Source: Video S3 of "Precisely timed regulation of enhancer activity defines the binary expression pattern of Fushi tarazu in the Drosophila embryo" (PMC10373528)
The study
The authors use live confocal imaging of fly embryos to ask how two enhancers of the gene fushi tarazu (ftz), called zebra and autoregulatory, are used over time as cells take on high or low Ftz levels.

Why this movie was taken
To film one enhancer on its own. The embryo carries a single-copy reporter in which the autoregulatory enhancer drives a ftz transcription unit with 24 MS2 loops in its 5′ intron. Maternal MCP-mCherry-NLS marks nuclei (blue) and binds the MS2 RNA, so sites of active transcription appear as dots (accentuated in yellow). The embryo also carries LlamaTagged Ftz and GFP, but only the mCherry signal is shown. Single panel, zoomed-in view, maximum-intensity projection. The printed clock is in minutes, with 0 at the onset of gastrulation, running from -29 to 10 min. Scale bar 20 µm.

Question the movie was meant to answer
When and in which nuclei do transcription dots appear from this reporter, and how do they change over time?

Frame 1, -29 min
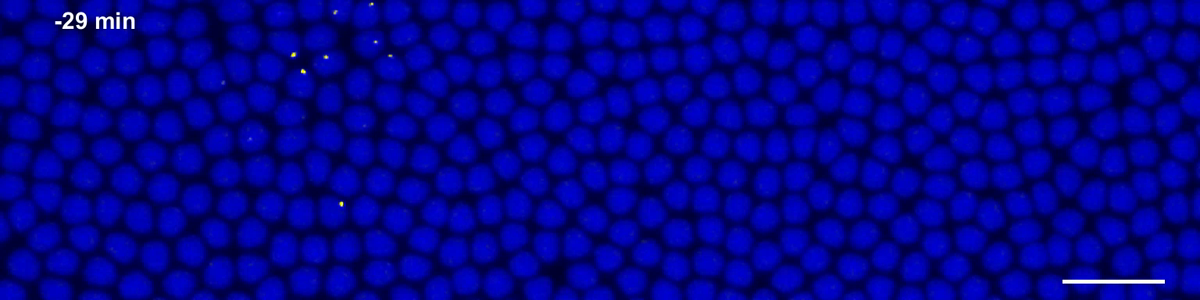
The blastoderm is a single sheet of nuclei beneath the embryo surface, and about half an hour before gastrulation it should be in nuclear cycle 14, with membranes growing in to make each nucleus a cell. The nuclei, marked by MCP-mCherry-NLS, are round, closely packed and all in interphase, and nothing in their shape yet separates future high-Ftz from low-Ftz cells.

In other work, maternal, gap and pair-rule factors set up the seven ftz stripes through the zebra enhancer and stripe-specific elements; zebra alone is not essential (PMC8527495). The upstream region that carries autoregulation binds Ftz and its partner Ftz-F1, and can raise or sustain expression where Ftz has accumulated. Here the autoregulatory enhancer alone drives the reporter. As polymerases copy the intron, its MS2 loops recruit MCP, so a dot reports nascent RNA at the single reporter locus, not Ftz protein or accumulated mRNA. The movie can therefore show when each nucleus engages the enhancer and whether it stays engaged.

Now the enhancer is almost silent across the field. Only about eight to ten nuclei carry clear dots, most in one small cluster, with another active nucleus at a similar position along the embryo's long axis. Those dots are already bright, so this activity began before filming. It may mark one stripe, where Ftz or a cooperating activator has crossed threshold. A Ftz-independent start is also possible, because the upstream region has a nested element that drives ftz stripe 2, found through its clustered maternal and gap protein sites (PMC12752513). Faint specks elsewhere could be weak transcription or unbound MCP background.

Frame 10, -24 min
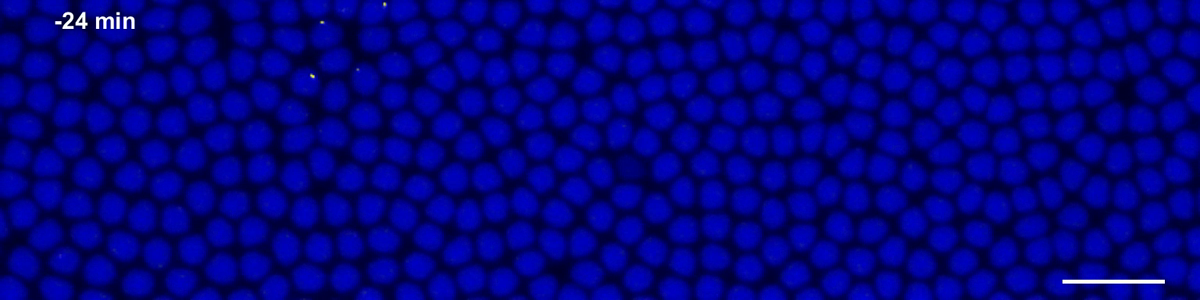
An early round of autoregulatory-enhancer activity is dying away before any stripe has formed. Active loci stay within the same strip, about three to four nuclei wide, but their number falls from about ten to four and their summed signal to about a third by -24 min. Several loci in the first cluster transcribe for three to four minutes and then fade, a nucleus midway along the strip transcribes for about two minutes and stops, and others further along flicker on briefly. The restriction to one band strengthens the stripe reading, though the stripe has not filled in and no second one has appeared.

Because a dot needs continuing initiation to replace RNAs that are spliced or released, its loss means the locus has paused. Either activator input, perhaps Ftz itself, is near threshold and supports only occasional bursts, or an early, Ftz-independent input to this region is being withdrawn; the dots alone cannot separate these. Loss of MCP signal is a poor explanation, since nuclear MCP drops by less than a tenth over these minutes.

Outside the strip, one nucleus progressively loses MCP-mCherry-NLS while its neighbours keep theirs. It may be sinking out of the imaged layer, as defective nuclei do in other blastoderms, or failing to retain the protein.

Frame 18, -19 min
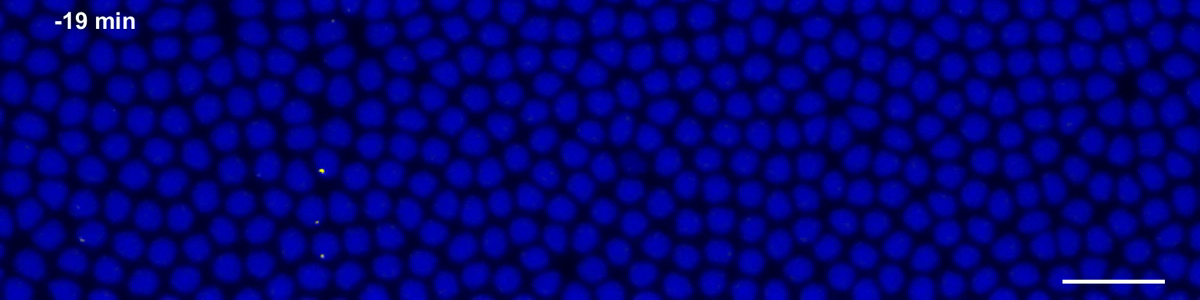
The enhancer passes through its quietest point and then restarts in different nuclei of the same strip. The cluster transcribing at one end falls almost silent, and by about -21 min the strip's summed signal is roughly an eighth of its starting level. A nucleus midway along the strip then starts a strong burst from about -20 min, and two weaker loci appear further along. At -19 min these three dots lie roughly in a single file of nuclei, within a narrower band than the early activity, which had spread farther toward one side of the strip. That may be an emerging stripe margin, but three loci are too few to say.

Two weak loci appear in turn from about -21 min some seven to eight nuclei away along the long axis. That matches the known pair-rule repeat, so they could be the first sign of a neighbouring stripe. Elsewhere, specks remain faint and short-lived, close to MCP background.

No early-firing nucleus has stayed on. The lull with a change of members suggests two phases, perhaps an early input that fades before Ftz and its cofactors reach levels that sustain this enhancer, but near-threshold bursting could look similar. The lull belongs to this enhancer: in the companion film of the zebra reporter, about forty to fifty nuclei in a similar field are transcribing at these times.

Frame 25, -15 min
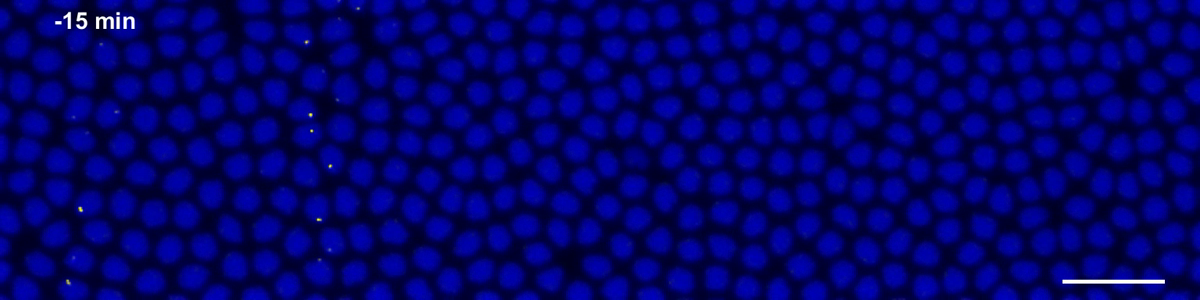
The autoregulatory enhancer is being recruited in more nuclei, and some loci now stay active for longer. From about -18 min, dots appear along nearly the whole imaged length of the first strip, and by -15 min they form an irregular file only one or two nuclei wide. One newly active locus near one end persists from about -18 to -15 min, though others still fade. This points to bursts growing longer or more frequent, probably as Ftz and its cofactors accumulate past threshold. The narrow file supports the stripe-margin idea; in other work, late ftz stripes are strongest toward their anterior edge.

The weak activity seven to eight nuclei away is now better supported as a second stripe. Its first bright locus faded, but a neighbouring nucleus that had flickered weakly, then paused near -17 min, resumes and strengthens by -15 min. Another nucleus peaks near -16 min and weakens again, so commitment is uneven. Where further stripes would be expected, nuclei remain almost silent, suggesting that stripes engage this enhancer at different times.

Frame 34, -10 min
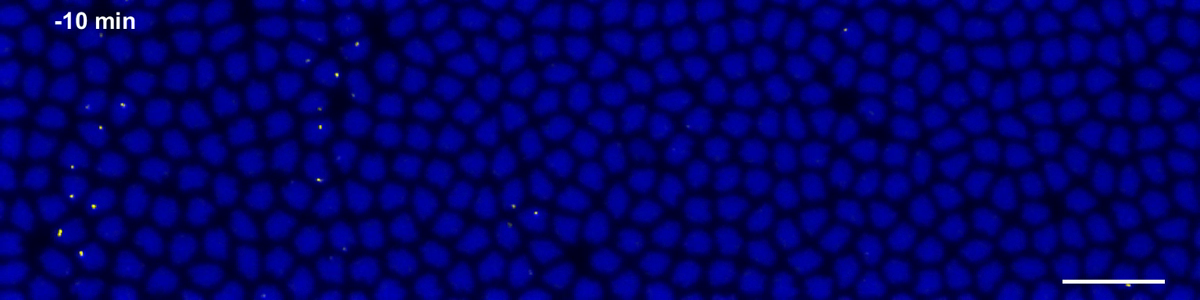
The second stripe is moving from sporadic bursts to sustained use of the autoregulatory enhancer, and it now rivals or exceeds the first. One nucleus there brightens steadily from -15 min and is still strong at -10. Two neighbours join at about -12 min and stay on, and two more strengthen by -10, making a nearly continuous file. The locus already bright at -15 min nearly goes dark at -12, then recovers, so even a committed nucleus still bursts, but its pauses are short. Some dots look doubled, probably replicated sister copies of the reporter.

Recruitment by neighbouring nuclei need not mean signalling between them. Each has probably crossed a Ftz and cofactor threshold at about the same time, since Ftz should act within its own nucleus.

The first stripe remains active, but its members still turn over. A group of weaker dots six or so nuclei beyond it, on the side away from the second stripe, appears around -10 min and is a candidate third stripe. Isolated dots farther on are too few to assign.

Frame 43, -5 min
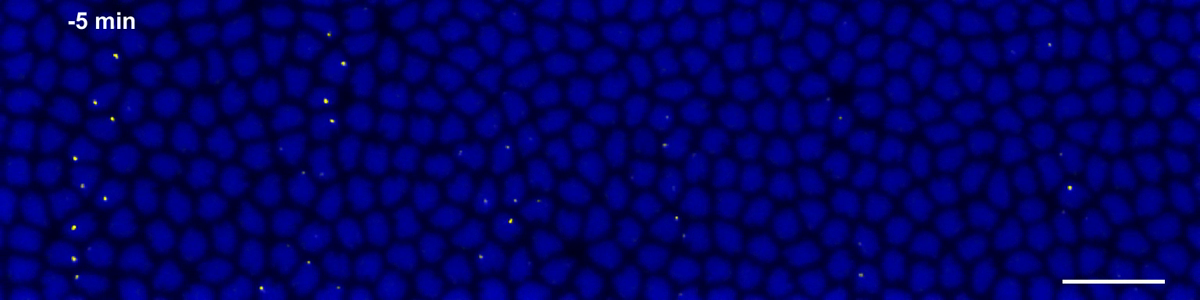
The autoregulatory enhancer is now in sustained, still bursty use in the second stripe, and further stripes are joining. One nucleus there holds a strong dot from about -9 min onward, and the nucleus beside the stripe's gap switches on at -9 and stays on. Two others go dark or nearly so for roughly one to two minutes, then restart, whereas another that was strong until -7 is almost off by -5. Because dark loci restart within minutes, their activators probably remain present, and the pause reflects promoter or enhancer switching rather than lost identity.

The first stripe has four strong loci along one part and mostly weak ones elsewhere. The candidate third stripe is now convincing: one locus persists from -9 min, and weaker ones join along its length. Sparse dots beyond it fall into three further bands, probably stripes four to six.

Their spacing fits ftz stripes 1 to 6. The first stripe to fire would then be ftz stripe 2, the second ftz stripe 1, just anterior of it, and the rest follow in order toward the posterior. Staggered recruitment could mean each nucleus reaches its own Ftz and cofactor threshold, though Ftz is not shown. The order argues against Ftz alone: endogenous ftz mRNA appears first in stripes 1 and 5 (PMC12752513), yet here the fifth band is among the weakest.

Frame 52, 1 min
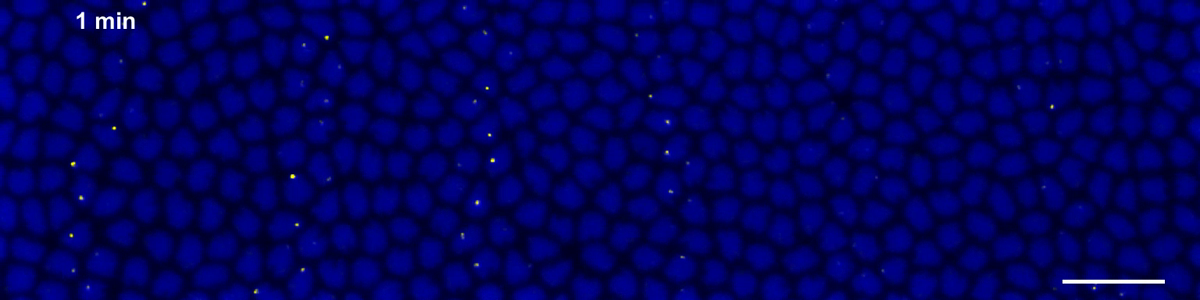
The autoregulatory enhancer is now engaged across neighbouring stripes as gastrulation begins. The third stripe shows only modest dots at -1 min, gains stronger loci by 0, and by 1 min forms a nearly continuous file about one nucleus wide, along the edge facing the first stripe. The fourth more than doubles its output between -5 and -1 min, while the fifth remains faint.

Relative to the nuclei themselves, active loci in the first and the third to sixth stripes shift about 3–4 µm anteriorly during these minutes, roughly half a nucleus. New loci come on along the anterior side as posterior ones fall silent, so the stripe moves through the cells. In other work, live eve stripes move the same way, by exchanging bursting nuclei from their posterior to their anterior flank (PMC7864633).

The older stripes keep switching. In the first, the cluster strong at -5 min stays strong until about -1 and then weakens, while another nucleus strengthens from -1. The second drops to about a quarter of its output by -2 min and recovers to half by 1 min, including one locus that goes nearly dark around -1 to 0 and returns. In the sixth, one locus dims, recovers and fades as another nucleus turns on. Such staggered bursting probably reflects promoter switching despite sustained activator.

Nuclei also begin to drift a few micrometres across the long axis, probably pulled by gastrulating tissue, so dots move with their nuclei.

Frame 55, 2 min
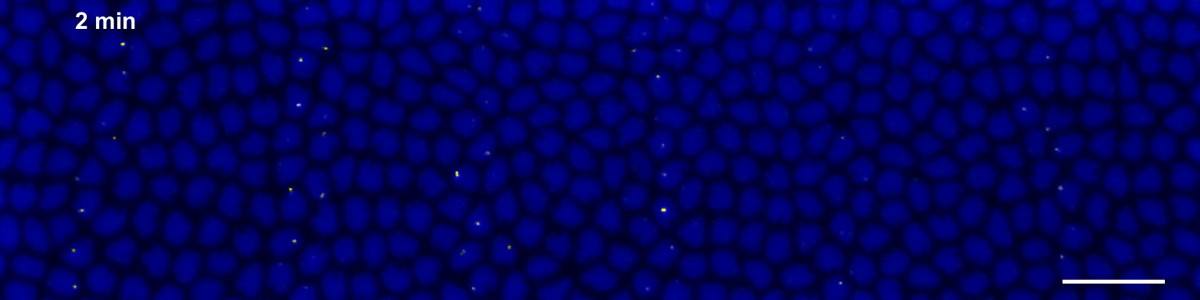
The stripes keep their positions while their active loci trade places, so over this minute or so the autoregulatory enhancer is bursting within an established pattern, not redrawing it. In the second stripe, the brightest of three neighbouring loci declines steadily and is nearly off by 2 min, while the two next to it along the stripe keep transcribing. That again argues for switching at each locus over a stripe-wide loss of activator.

The third stripe's near-continuous file proves transient: several loci fade, while one weak locus on the side facing the first stripe brightens abruptly. The fourth gains a strong locus that stays on from soon after 1 min. The sixth stripe's strong locus dims, but its neighbours form a sparse file of modest dots, probably because more nuclei have reached the threshold. The fifth manages only a brief burst in one nucleus, suggesting weaker or later engagement.

Nuclei continue drifting across the long axis, by up to about 4 µm, consistent with gastrulation movements, and carry their loci with them.

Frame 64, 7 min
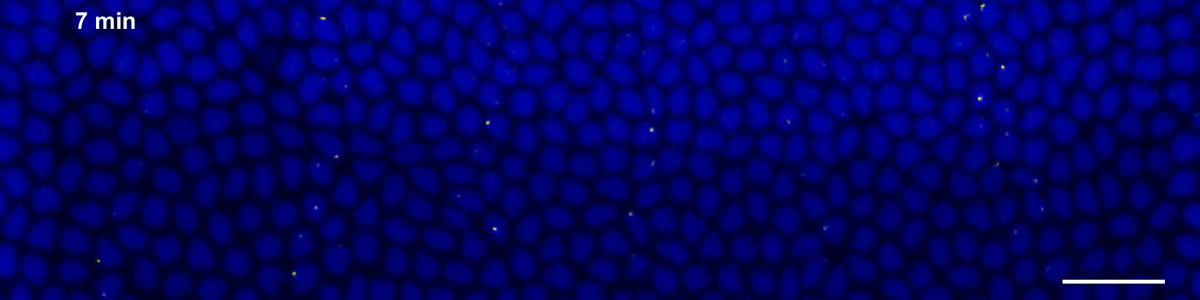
The autoregulatory enhancer keeps bursting within the established stripes, but its strongest output shifts between them as tissue movement speeds up. In the first stripe, neighbouring loci transcribe strongly from about 3 to 5 min, then weaken by 6. The second keeps one or two strong loci but thins to a few dots by 7; nuclei there also look dimmer, so depth may hide weak transcription. The sixth now has the most continuous file, and one of its loci strengthens steadily from 6 to 7 min while its neighbour stays weak, again favouring independent switching.

The fifth stripe is engaged more than its earlier brief burst suggested: one locus appears to fire around 3 to 4 min, dips, peaks near 6 and fades, while another stays weakly active.

Nuclei move 11–17 µm across the long axis after 5 min, probably as invagination elsewhere in the gastrulating embryo pulls this sheet. Germband extension is not evident: the outermost stripes come slightly closer along the long axis instead of spreading apart. Active nuclei leave one edge of the field as others enter opposite, so turnover near the edges is not all enhancer switching.

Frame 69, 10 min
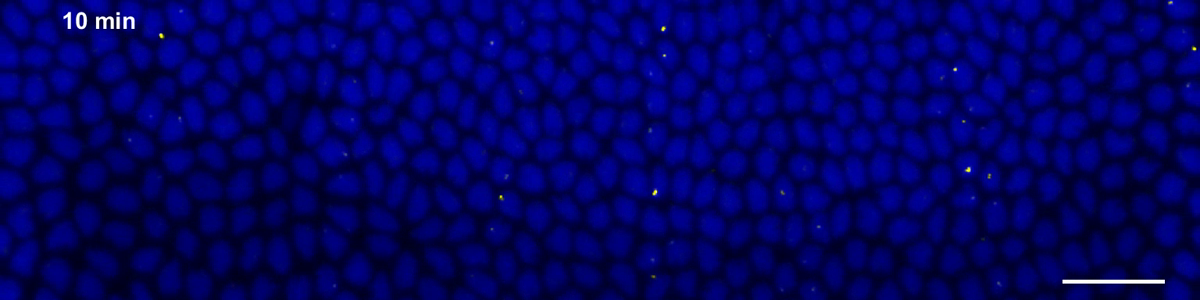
The autoregulatory enhancer is still bursting within established stripes as the movie ends, with some loci near continuous and others cycling. One sixth-stripe locus transcribes from 7 to 10 min, whereas a third-stripe locus is bright from 7 to about 9 min, dims for roughly a minute and returns by 10. Such quick recovery again favours promoter or enhancer switching with activators still present. The fourth stripe becomes most active, forming a file by 9 min; at 10 another locus there brightens strongly. The first falls nearly silent in the last frame as two loci shut off, too late to tell a pause from a lasting loss, while a second-stripe nucleus near the field edge lights up strongly. The fifth stays weak. Dots at the posterior-most visible edge lie 40–45 µm beyond the sixth stripe, where ftz stripe 7 would be expected, so they are probably its first visible loci.

Nuclei move another 10–16 µm across the long axis, so some active loci leave the field. Third- and sixth-stripe loci also come about 5 µm closer, perhaps through local tissue deformation or surface curvature in projection.

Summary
The autoregulatory enhancer, known from other work to be bound by Ftz, drives transcription in bursts, and MCP-mCherry reveals nascent MS2 RNA as a dot at the reporter locus. At -29 min about ten nuclei in one strip are active; this early round fades to about an eighth of its signal by -21 min. From about -20 to -18 min a second phase begins in other nuclei of the same strip, and some bursts lengthen. A second stripe moves to sustained, still bursty transcription by -10 min, and a third is convincing by -5, when sparse dots also mark three further bands. Around gastrulation six bands are discernible, though the fifth stays weak. Active nuclei mostly form irregular files one or two nuclei wide, and those files shift anteriorly through the cells. Individual loci pause and restart within minutes, so activators probably persist while promoter or enhancer state switches. After 5 min, nuclei move across the embryo's long axis, carrying loci through the field. By 10 min the fourth and sixth stripes remain active, and the first drops in the last frame. Stripes are numbered by appearance; by position the first is probably ftz stripe 2, the second ftz stripe 1, and the others ftz stripes 3 to 6, with stripe 7 probably just entering view.

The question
The movie answers this largely for timing and place, but only partly for regulation. Dots are rare from -29 to -19 min and almost all in one band, with a lull near -21. By -5 min, two stripes transcribe strongly and others are joining; at 2 min, dots occupy narrow, spaced files with most intervening nuclei silent. Individual loci then keep pausing and restarting, and the strongest stripes differ by 10 min. The enhancer alone therefore produces mainly late, striped, bursty transcription, which fits other work in which deleting the upstream autoregulatory region affects ftz only after gastrulation (PMC12752513). The movie does not show Ftz levels, so it cannot establish a Ftz threshold or link reporter activity to final high or low state. Late losses also include nuclei leaving the field or dimming with depth.

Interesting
1. Stripes engage unequally: the first fires by -29 min, while the fifth is still weak at 10. In other work endogenous ftz stripes 1 and 5 appear first (PMC12752513), so Ftz supply alone is unlikely to set this order; cofactors or repressors may differ between stripes. The stagger is clear here, but its cause is uncertain. Compare reporter onset with LlamaTagged Ftz, nucleus by nucleus, across several embryos, then alter Ftz dose.

2. Early first-stripe activity fades before the later phase. It could reflect near-threshold Ftz, or Ftz-independent input: the upstream region contains a nested element that drives ftz stripe 2 (PMC12752513), though I do not know whether this reporter includes it. I am confident the activity is transient, less so about why. Test the reporter in ftz mutants, with its Ftz sites mutated, and without the nested element.

3. Neighbouring loci in one stripe rise and fall separately, and dark loci can recover within minutes. This suggests local promoter or enhancer switching under persistent activator; I am moderately confident, since focus and nuclear movement could hide weak dots. Put two differently labelled reporter alleles in the same nucleus: independent bursts would favour switching at each locus, while shared pauses would favour fluctuating activator.

4. Between about -10 and 1 min the active loci shift 3–8 µm anteriorly relative to the nuclei, depending on the stripe. Exchange of bursting nuclei from the posterior to the anterior flank, as reported for eve (PMC7864633), would explain it. I am fairly confident of the direction, less of the size, because each stripe has few loci. Track every nucleus and test whether Ftz protein shifts with them.

